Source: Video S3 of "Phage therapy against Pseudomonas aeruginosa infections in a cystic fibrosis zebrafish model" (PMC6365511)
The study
The authors inject Pseudomonas aeruginosa (strain PAO1) into zebrafish embryos, either controls or embryos in which cftr is knocked down with morpholinos (CF embryos), and test treatment with a cocktail of four phages that infect this strain.

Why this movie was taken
To follow the infection live in CF embryos; a companion movie shows control (WT) embryos. The labels do not state the genotype; CF is taken from the caption and file order. Upper embryo ("+ Bacteria"): PAO1 only. Lower embryo ("+ Bacteria and Phages"): PAO1 plus phages. About 30 bacteria per embryo were injected into the duct of Cuvier at 48 h post fertilization; phages were injected into the yolk, in most experiments about 30 min later. Green is GFP made by the bacteria; the embryos carry no stated marker. Green dashed lines and text in the first frame are drawn on, apparently outlining the embryos. Live confocal imaging, 10x objective, 300 µm z-stacks; the methods give one stack every 15 min. No clock or scale bar is visible in the frames supplied.

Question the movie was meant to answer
How do the amount and location of bacterial fluorescence change over time in each CF embryo, and do the two embryos differ?

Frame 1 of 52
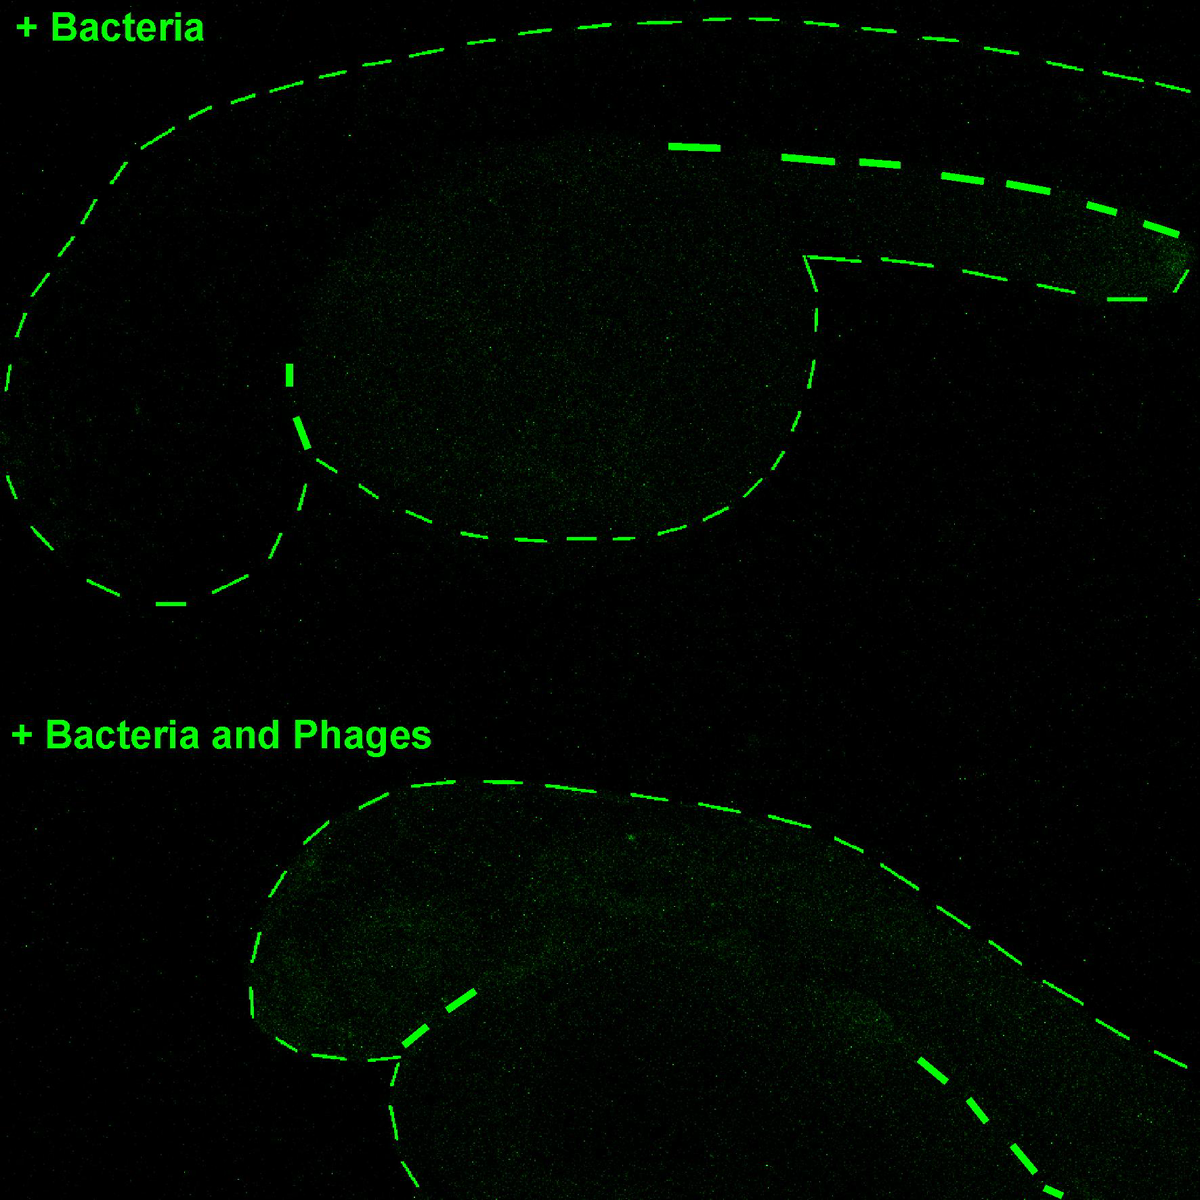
Two zebrafish embryos, taken from the caption to be cftr-knockdown, each carry a small bloodstream inoculum of Pseudomonas aeruginosa, and the movie asks whether those bacteria can found a growing infection. The duct of Cuvier returns blood across the yolk to the heart, so bacteria injected there can reach the whole circulation. At two days the embryo relies on innate defence, mainly macrophages and neutrophils; in other zebrafish work, cftr knockdown raised the early P. aeruginosa burden, for one strain about 3.5-fold at 8 h [PMC8515127]. In the lower embryo, phages add a second pressure: lytic phages bind the bacteria, multiply inside and burst them, but those placed in the yolk must first reach their hosts. GFP reports bacteria only, so phages, immune cells and Cftr are unseen.

The infection is at the limit of detection. The phage-treated animal has one compact focus just behind the head that stands well above the noise, so it probably already holds a bacterial cluster, though an autofluorescent cell could look the same. The bacteria-only animal shows no such focus, only a weak haze over its yolk and yolk extension that is probably tissue autofluorescence and detector noise. About 30 scattered cells could easily escape notice at this magnification, so the absence of other foci does not mean absence of bacteria.

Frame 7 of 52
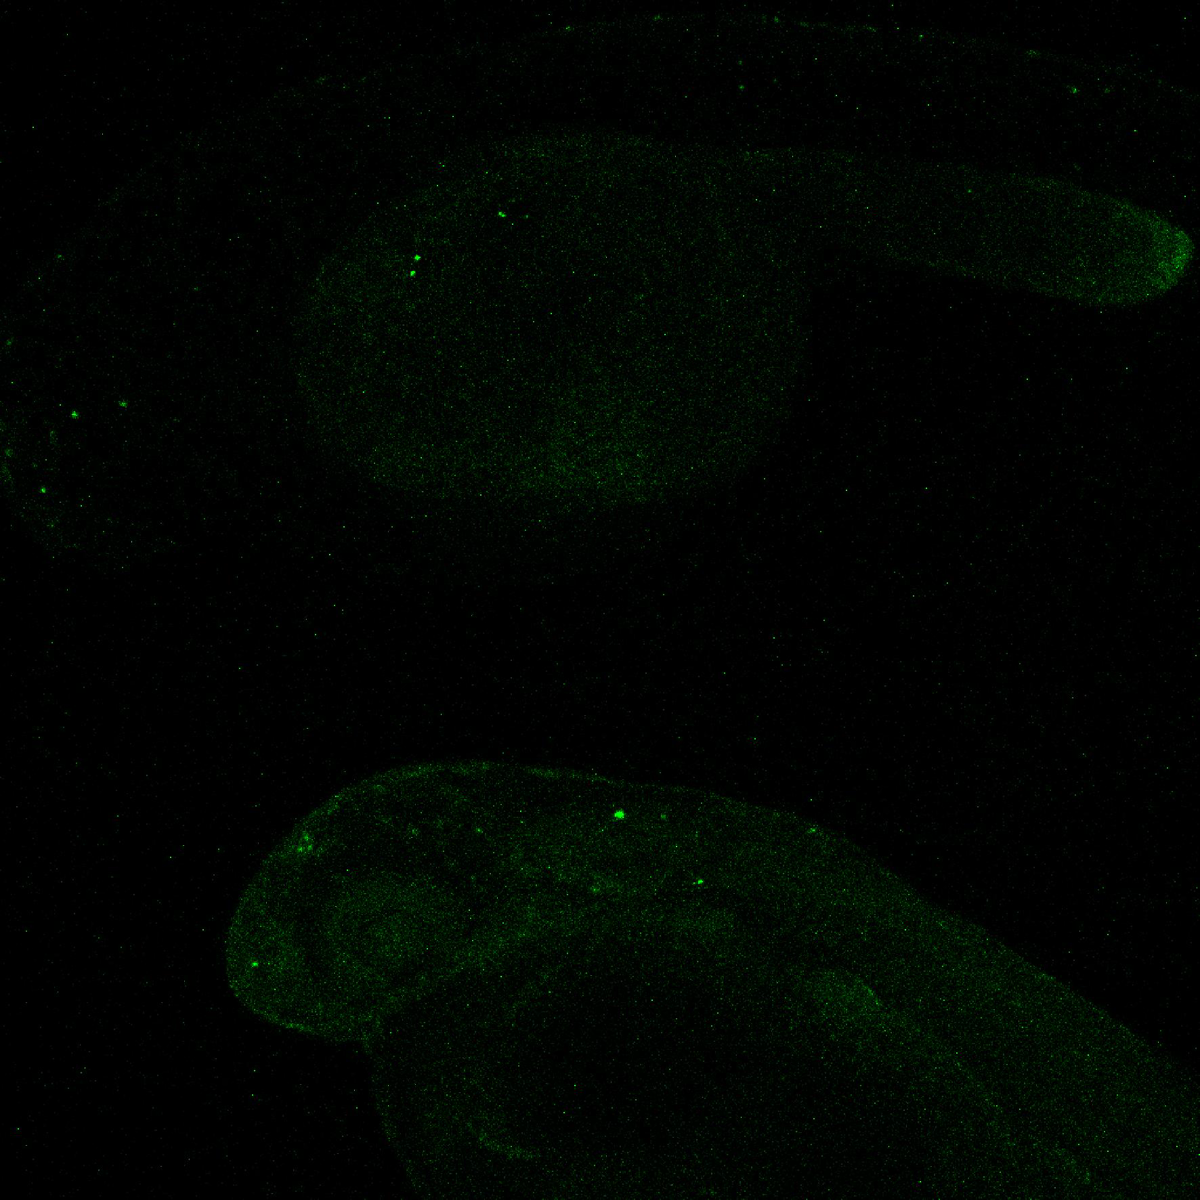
Bacteria have become detectable as clusters in both embryos. In the bacteria-only animal two pairs of compact GFP foci stand out, one over the front of the yolk near the heart region and one on its dorsal surface, with a few more in the head. The phage-treated animal keeps the focus behind the head, now much brighter, and shows weaker ones in the head and trunk, beside patchy signal along its dorsal head that may be partly autofluorescence. This scatter fits seeding through the blood.

Growth need not explain the change. The opening picture is a single stack held still, so this is only the second distinct stack; if the two are consecutive, about 15 min separates them, less than a bacterial division would usually need. Both embryos have also shifted and the haze is somewhat brighter, outlining the lower embryo's eye, so the imaged depth or sensitivity has probably changed and exposed bacteria already there. The foci may be small bacterial groups or phagocytes packed with engulfed bacteria; in other zebrafish work macrophages and neutrophils take up P. aeruginosa quickly [PMC8515127], but they are unlabelled here. Phages have produced no visible advantage yet.

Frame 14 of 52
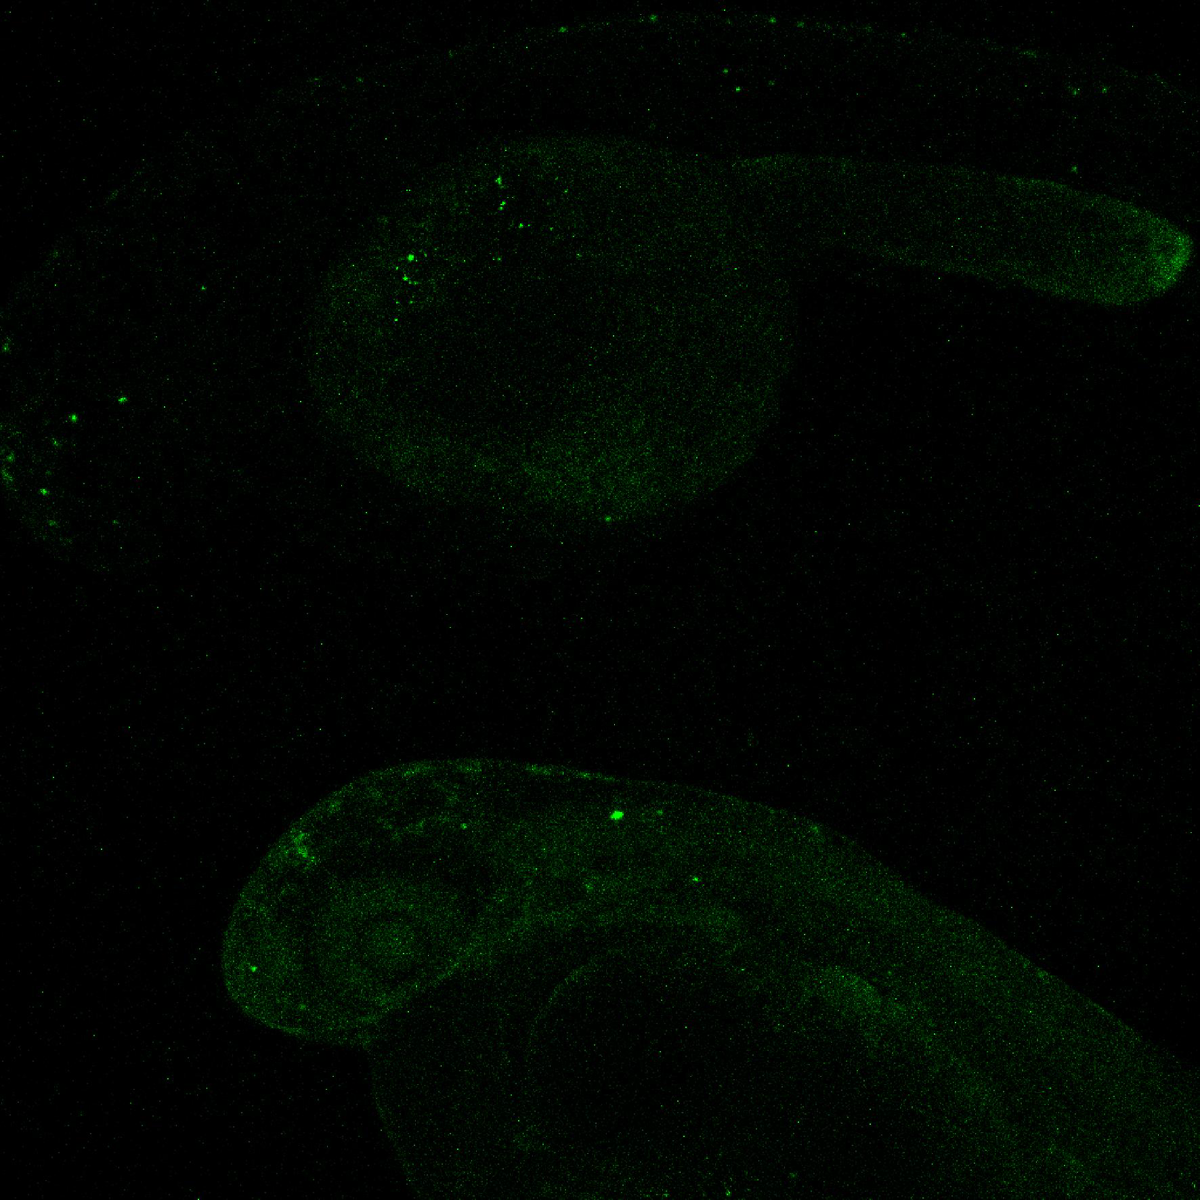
The bacteria-only embryo is probably now supporting bacterial growth, mainly over its yolk, where four GFP foci have become a loose front patch of about ten and a smaller dorsal group. New foci appear gradually beside the old ones. Head foci also increase, from about seven to about twelve, while the earlier ones keep their positions, so they are held in tissue or vessels rather than carried by blood. A few more mark the back. The bright GFP area over the yolk roughly doubles in about 1.75 h (at one stack per 15 min), as one or a little more than one division would give. Local division and shedding could explain the patch, as could unlabelled phagocytes bringing engulfed bacteria together there.

The phage-treated embryo also brightens, but less clearly through bacteria. Its focus behind the head gains about a quarter in brightness and several weaker ones persist, so these bacteria have not been cleared. Most of the other gain lies in patchy dorsal head signal and rises together with the tissue haze; similar head signal is present from the first stack in one embryo of the companion movie, so it is probably largely autofluorescence. Lysis may be balancing growth, but a smaller inoculum or uptake by phagocytes would look the same.

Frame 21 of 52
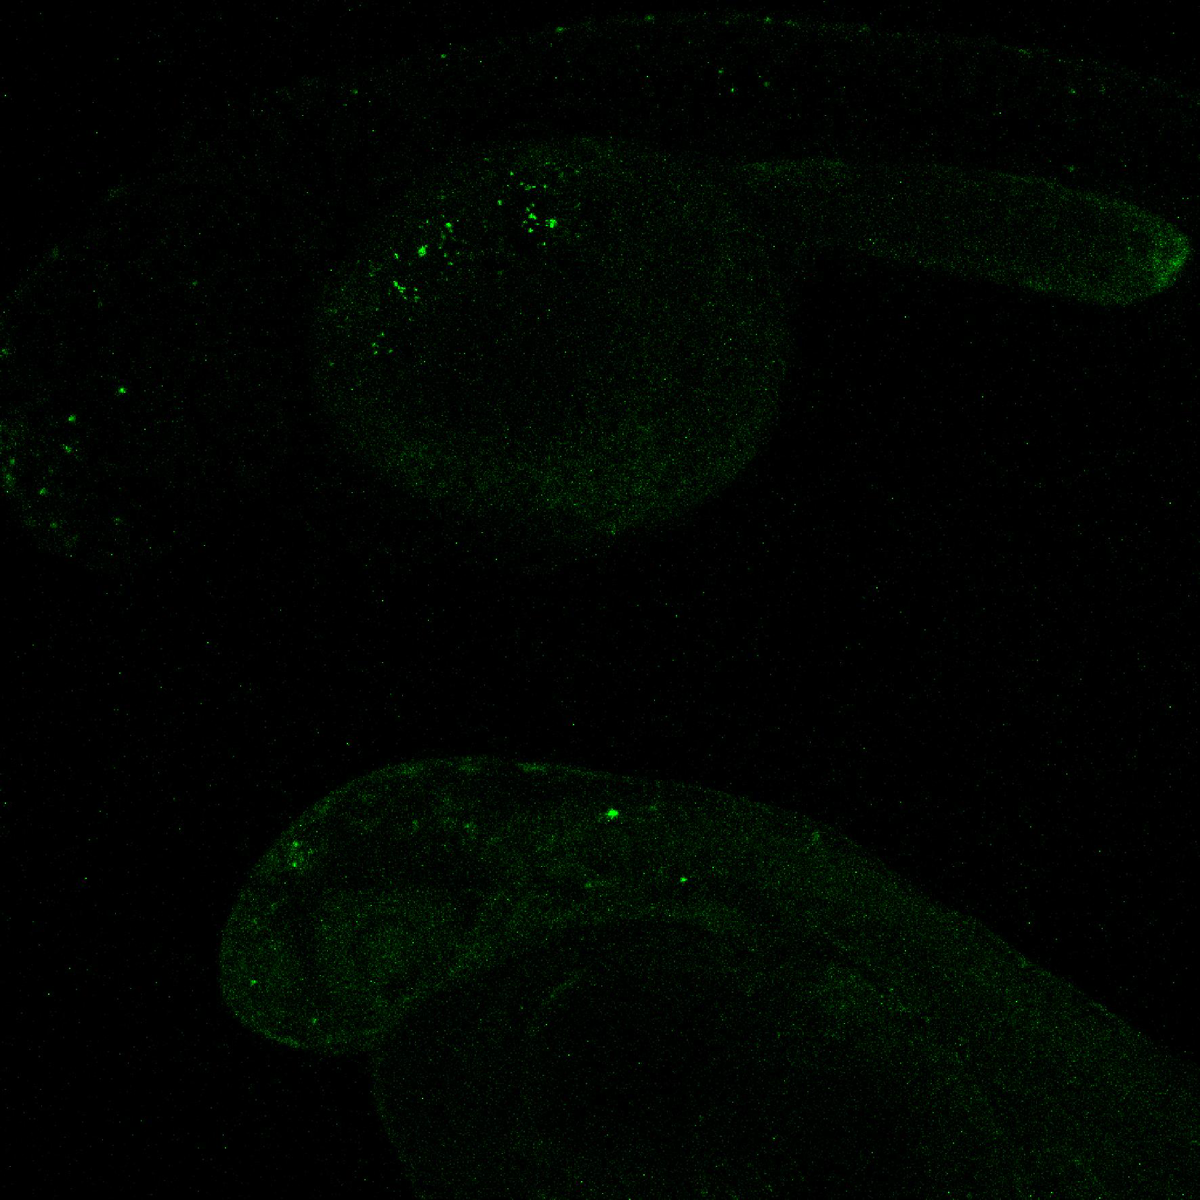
In the bacteria-only embryo the infection is now expanding on the yolk, over its front and upper surface. GFP foci there rise steadily from about ten to over twenty, and the second group, on the dorsal surface farther back, gains foci and a brighter clump. Bright GFP area nearly doubles again in about 1.75 h (at one stack per 15 min), so bacterial division is the likely driver, but the signal spreads as many small points rather than one swelling colony, so bacteria or the phagocytes carrying them probably also disperse. Head and back foci barely change, so growth depends on place. The duct of Cuvier crosses this yolk surface, so more bacteria may have stayed near the injection site; leakage into nutrient-rich yolk is another possibility, which this view cannot separate from growth in vessels or phagocytes.

The phage-treated embryo makes no net gain. Its focus behind the head and other clear foci remain, while the patchy head signal falls back. The main focus dims by about a seventh, but tissue haze fades at least as much, so this is not evidence of lysis. The embryos now clearly diverge, though one pair cannot assign that to phages.

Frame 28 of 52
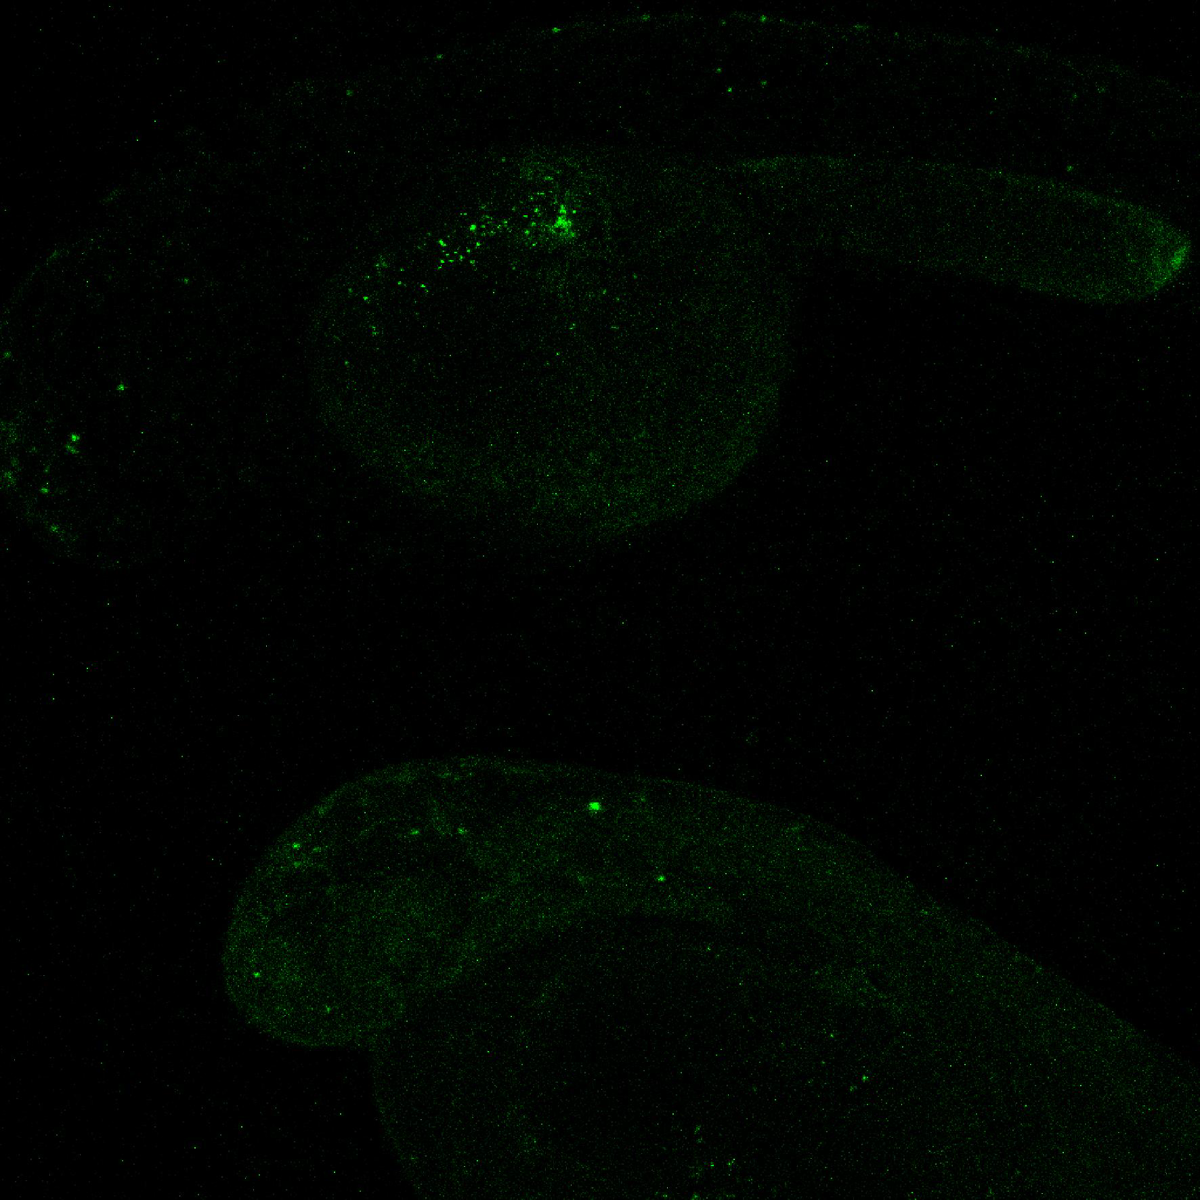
The bacteria-only infection is now concentrating, probably through both bacterial growth and gathering of bacteria already present. The rear group on the upper yolk surface condenses from separate foci into a dense clump with a halo of fine GFP signal, and its share of the yolk's bright signal rises from about a third to a half. The halo builds only there while the rest of the yolk barely changes, so it probably reports many unresolved bacteria, although GFP released from dying cells or out-of-focus signal could contribute.

Meanwhile, the front foci shift step by step along the yolk toward the clump, by about a tenth of the yolk's length. The rear foci first edge headward to meet them, and then the forming clump starts to drift tailward as well, while the yolk outline holds. Migrating phagocytes could carry the bacteria, or the duct of Cuvier may be remodelling and drawing its surface together. A few faint foci also appear deeper over the yolk, so some bacteria may be spreading.

The phage-treated embryo keeps its two clearest foci, which shift together toward the head, as expected if tissue carries them. Faint new specks over its yolk may be bacteria, so control looks sustained but clearance incomplete.

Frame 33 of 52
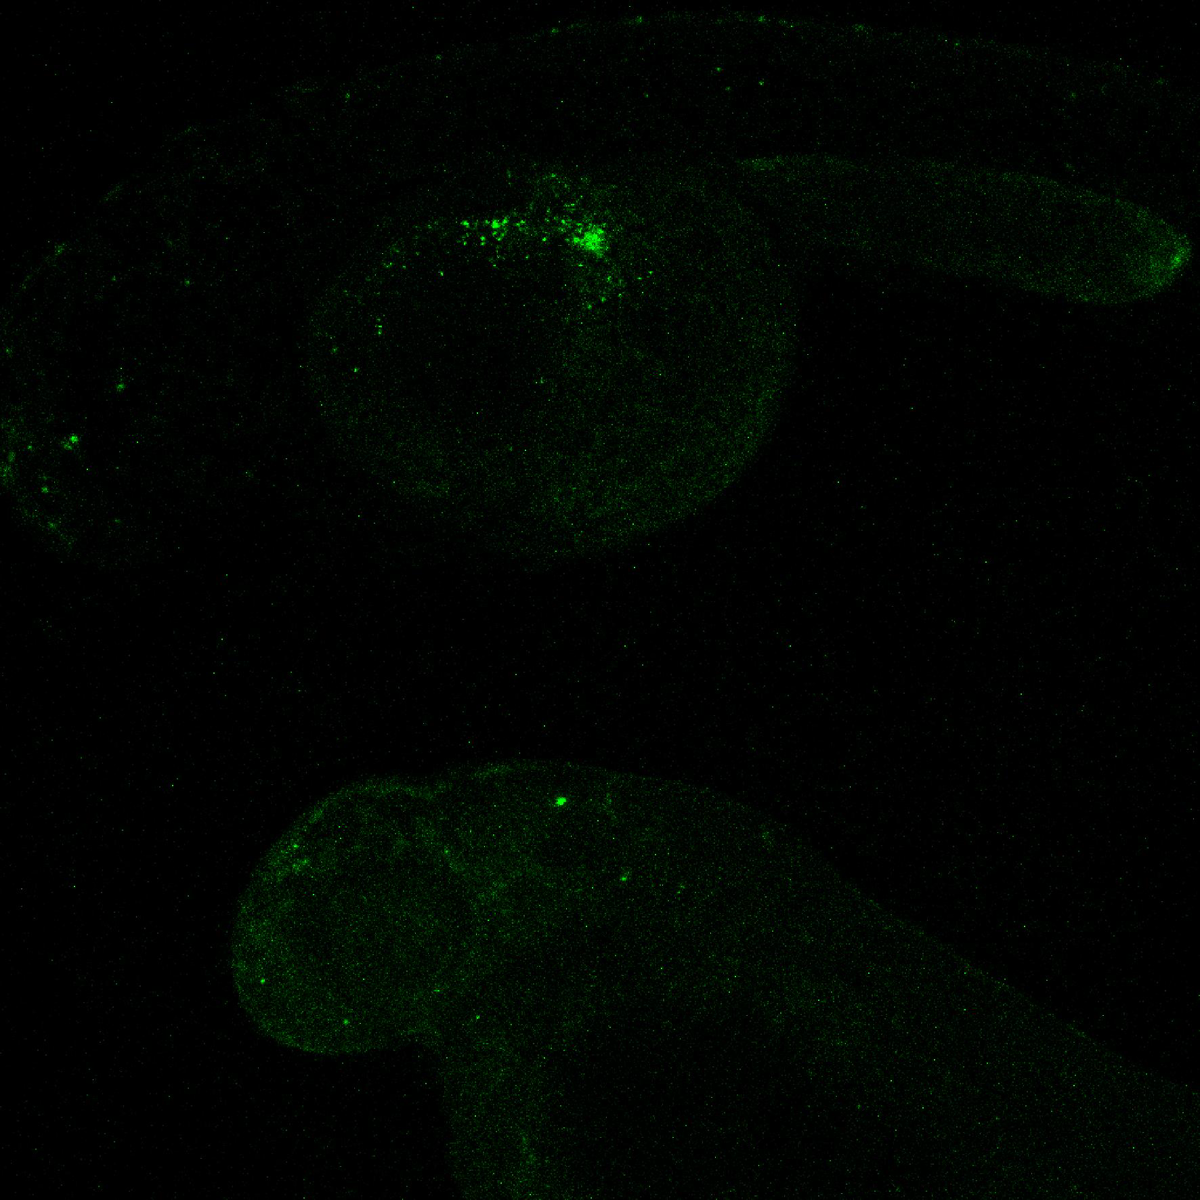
The bacteria-only infection is now growing mainly at its rear focus, where the clump on the upper yolk becomes broader, denser and brighter. Bright GFP over the whole yolk rises about 1.6-fold in about 1.25 h (at one stack per 15 min) and the clump nearly doubles in area. Less than one round of division overall could account for this, with bacteria or loaded phagocytes joining the clump from the side. The GFP haze and small foci now also reach down the yolk flank below the clump, so bacteria are probably spreading locally, while the head foci barely change.

The clump keeps drifting tailward, and the train of front foci moves the same way about half as far, while the yolk outline holds. This shared movement favours a surface layer, perhaps the remodelling duct of Cuvier, carrying the bacteria, although phagocytes could still add to it.

The phage-treated embryo keeps its bright focus behind the head at nearly constant strength, so it shows neither net growth nor lysis. The specks over its yolk first become more numerous, in two loose groups, then disappear within two stacks; the head and yolk change posture at the same time, so bacteria may have left the imaged depth rather than been lysed.

